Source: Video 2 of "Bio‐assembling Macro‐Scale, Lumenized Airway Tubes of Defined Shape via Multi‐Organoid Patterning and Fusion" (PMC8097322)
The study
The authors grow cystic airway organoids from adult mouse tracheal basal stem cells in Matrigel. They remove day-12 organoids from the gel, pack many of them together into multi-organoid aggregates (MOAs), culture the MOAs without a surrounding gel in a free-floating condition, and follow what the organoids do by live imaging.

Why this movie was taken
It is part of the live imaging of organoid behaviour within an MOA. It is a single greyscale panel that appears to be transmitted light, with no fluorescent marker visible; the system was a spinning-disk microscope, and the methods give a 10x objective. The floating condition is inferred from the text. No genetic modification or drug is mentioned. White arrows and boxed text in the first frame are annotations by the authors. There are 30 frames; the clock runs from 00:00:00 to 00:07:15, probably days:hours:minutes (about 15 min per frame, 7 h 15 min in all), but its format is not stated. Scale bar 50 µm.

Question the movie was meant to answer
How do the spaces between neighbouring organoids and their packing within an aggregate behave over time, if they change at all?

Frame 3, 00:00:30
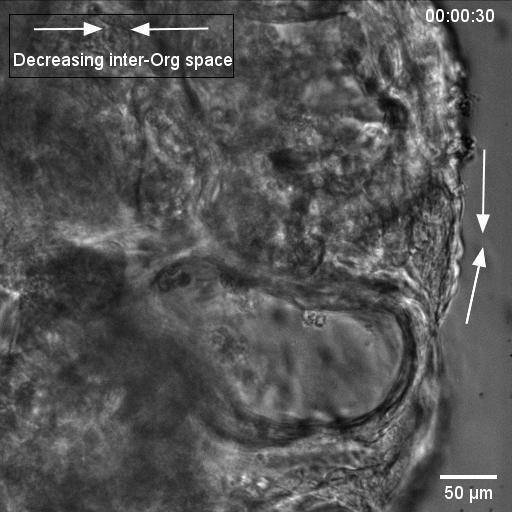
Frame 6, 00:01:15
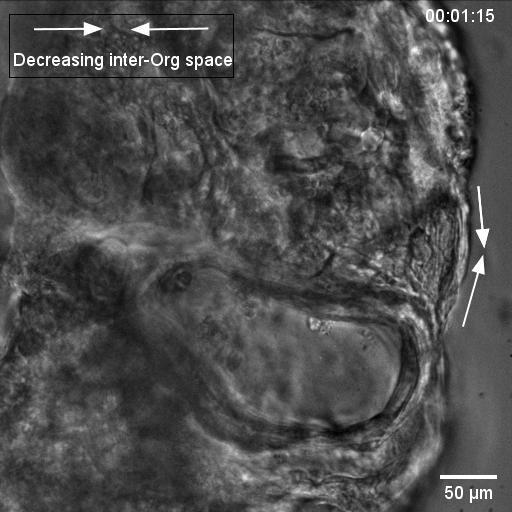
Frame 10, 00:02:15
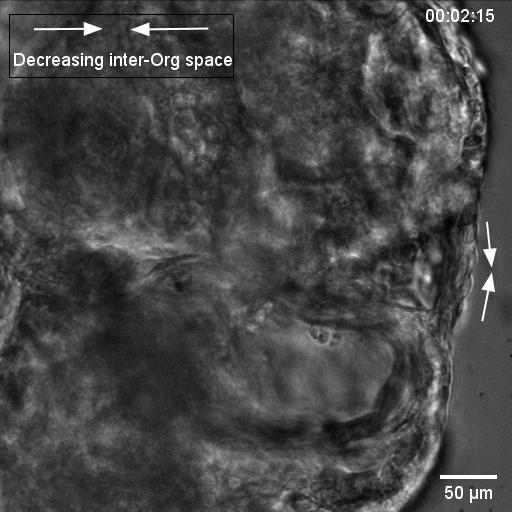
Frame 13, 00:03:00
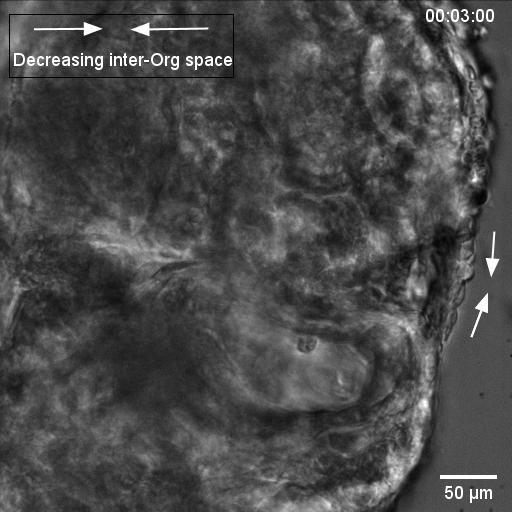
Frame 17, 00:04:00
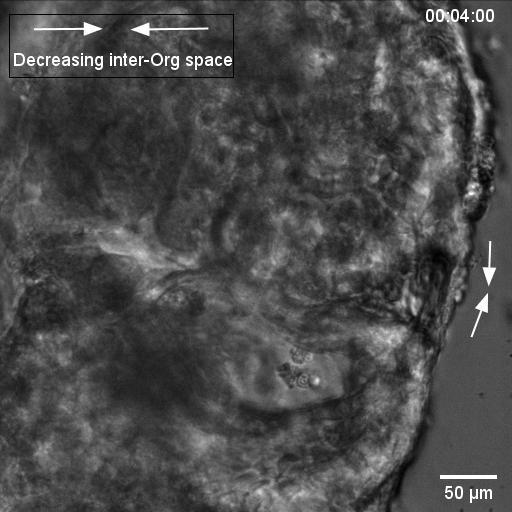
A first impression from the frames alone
The aggregate roofs over the junction first and leaves a buried cleft beneath. Seen: strands span the marginal wedge from 00:00:15, the outline is nearly flat by 00:05:00, and a dark cleft persists underneath to 00:07:15. Established knowledge: tissue surface tension can round an aggregate, commonly pictured as contact spreading at a neck. Inference: here outer smoothing is decoupled from adhesion of the facing walls, so an aggregate could look fused from its outline while internal boundaries persist. The roof could also trap fluid or debris.

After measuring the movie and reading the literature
Organoids share a skin before their gap closes
At one junction in a clump of mouse airway organoids, a shared outer cell layer already bridges two neighbours while the wedge under it is still narrowing; the paper itself describes this and plots it in four samples.

What cannot be tested comes first. One plane of unlabelled transmitted light cannot say whether the 'cleft' is a space, whether it is sealed, or whether it lies at the depth of the roof. The finding rests on 1 junction in 1 movie.

The arrangement itself is there. A sheet of bumpy cells already spans the wedge between a clear cyst and a dense organoid in the first frames, with stranded material beneath. The outline never has a deep notch; its shallow dip flattens from roughly 9 to 4 um by frame 23 (by eye). Roofing therefore precedes the movie and its being 'first' is not seen.

The wedge beneath is not left behind. Hand tracing gives an area falling from about 5,200 to 2,100 um2 over frames 2-23. Independent patch tracking agrees in direction but gives less: the two flanks approach by 20-29%. Traced area also stalls over frames 13-17.

From frames 17-20 a compact dark band appears along the interface. It grows to about 1,360 um2 at frame 26, then shrinks to 920 at frame 30. It survives two view or focus jumps. Its growth speaks against simply calling it the last of the wedge, and it is much darker than medium. Pressed-together walls or packed cells seem likelier than open fluid, but this is inference.

Of 3 other movies opened, 1 resembles it: Video 1 shows an advancing envelope and a light pocket beneath it from about 10 h to 39.5 h. The pocket's brightness relative to medium varies with the display (0.74-1.47) and it could be a lumen. Video 4 keeps an internal boundary but also an outer furrow. Video 3 is too coarse.

The paper contains the core of the finding. Figure 3a(i) appears to be this field turned by 90 degrees, with wedge and final sliver outlined as inter-organoid space (matched by eye to). Figure 3a(ii) plots envelope growth and then falling space in 4 of 4 samples, one of which stops well above zero. The text says that compaction follows a shared envelope and that interfacial disks remain after the contour is smooth; Figures 1, 3d, 4a and S3 fit.

So 'fused outside, still divided inside' is right but published. Full decoupling of smoothing from wall approach is not supported. Trapping of fluid or debris is untested; dextran exclusion and z-stacks would be needed. I score it low.

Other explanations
Identity of the dark band (compatible with the main explanation):
(a) Apposed walls ('interfacial disk') or packed cells and debris, no open space: about 0.6. For: it is far darker than medium (medium about 1.2 times tissue, band 0.24-0.35), whereas the cyst lumen looks as light as medium (by eye). Against: steep edges can darken a real gap; the authors outline the sliver as space.
(b) A still-open narrow cleft: about 0.25. For: continuous in position with the wedge. Against: its darkness and its late growth.
(c) Out-of-focus shadow from another plane: about 0.15. For: thick sample, view jumps, a second dark blob in the lobe in the same frames. Against: stable position over 10 frames.

Against envelopment: liquid-like rounding alone, about 0.07. Against it: a discrete cell sheet is present and Video 1 shows an advancing edge. No perturbation tests this.

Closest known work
Nearest: PMC8097322 (source, opened): same junction type, same order, persisting internal disks. Nothing is left as new except the untested question of sealing.
PMC7387529 (opened, passages): spheroid fusion departs from the liquid-drop model and depends on outer-layer structure; solid spheroids, no roofed cleft in the passages read.
PMC6514079 (opened, passages): chick intestinal organoids collide and fuse in Matrigel; no envelope-first order in the passages read.
PMC12238380 (opened; interface terms gave no match): lumen fusion by its abstract, not a surface bridge.

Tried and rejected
Automatic margin tracing: captured by arrows and debris, discarded. Dark-area measure in a check: clipped at y=310, replaced by a check. Pocket maxima in a check: partly fell outside the pocket, replaced by fixed regions in a check. Open fluid as the default reading of the band: rejected on darkness. Complete decoupling of outer smoothing from wall approach: rejected, the flanks approach in the same hours, though by only 20-29% when tracked. Single-frame artefact: rejected.

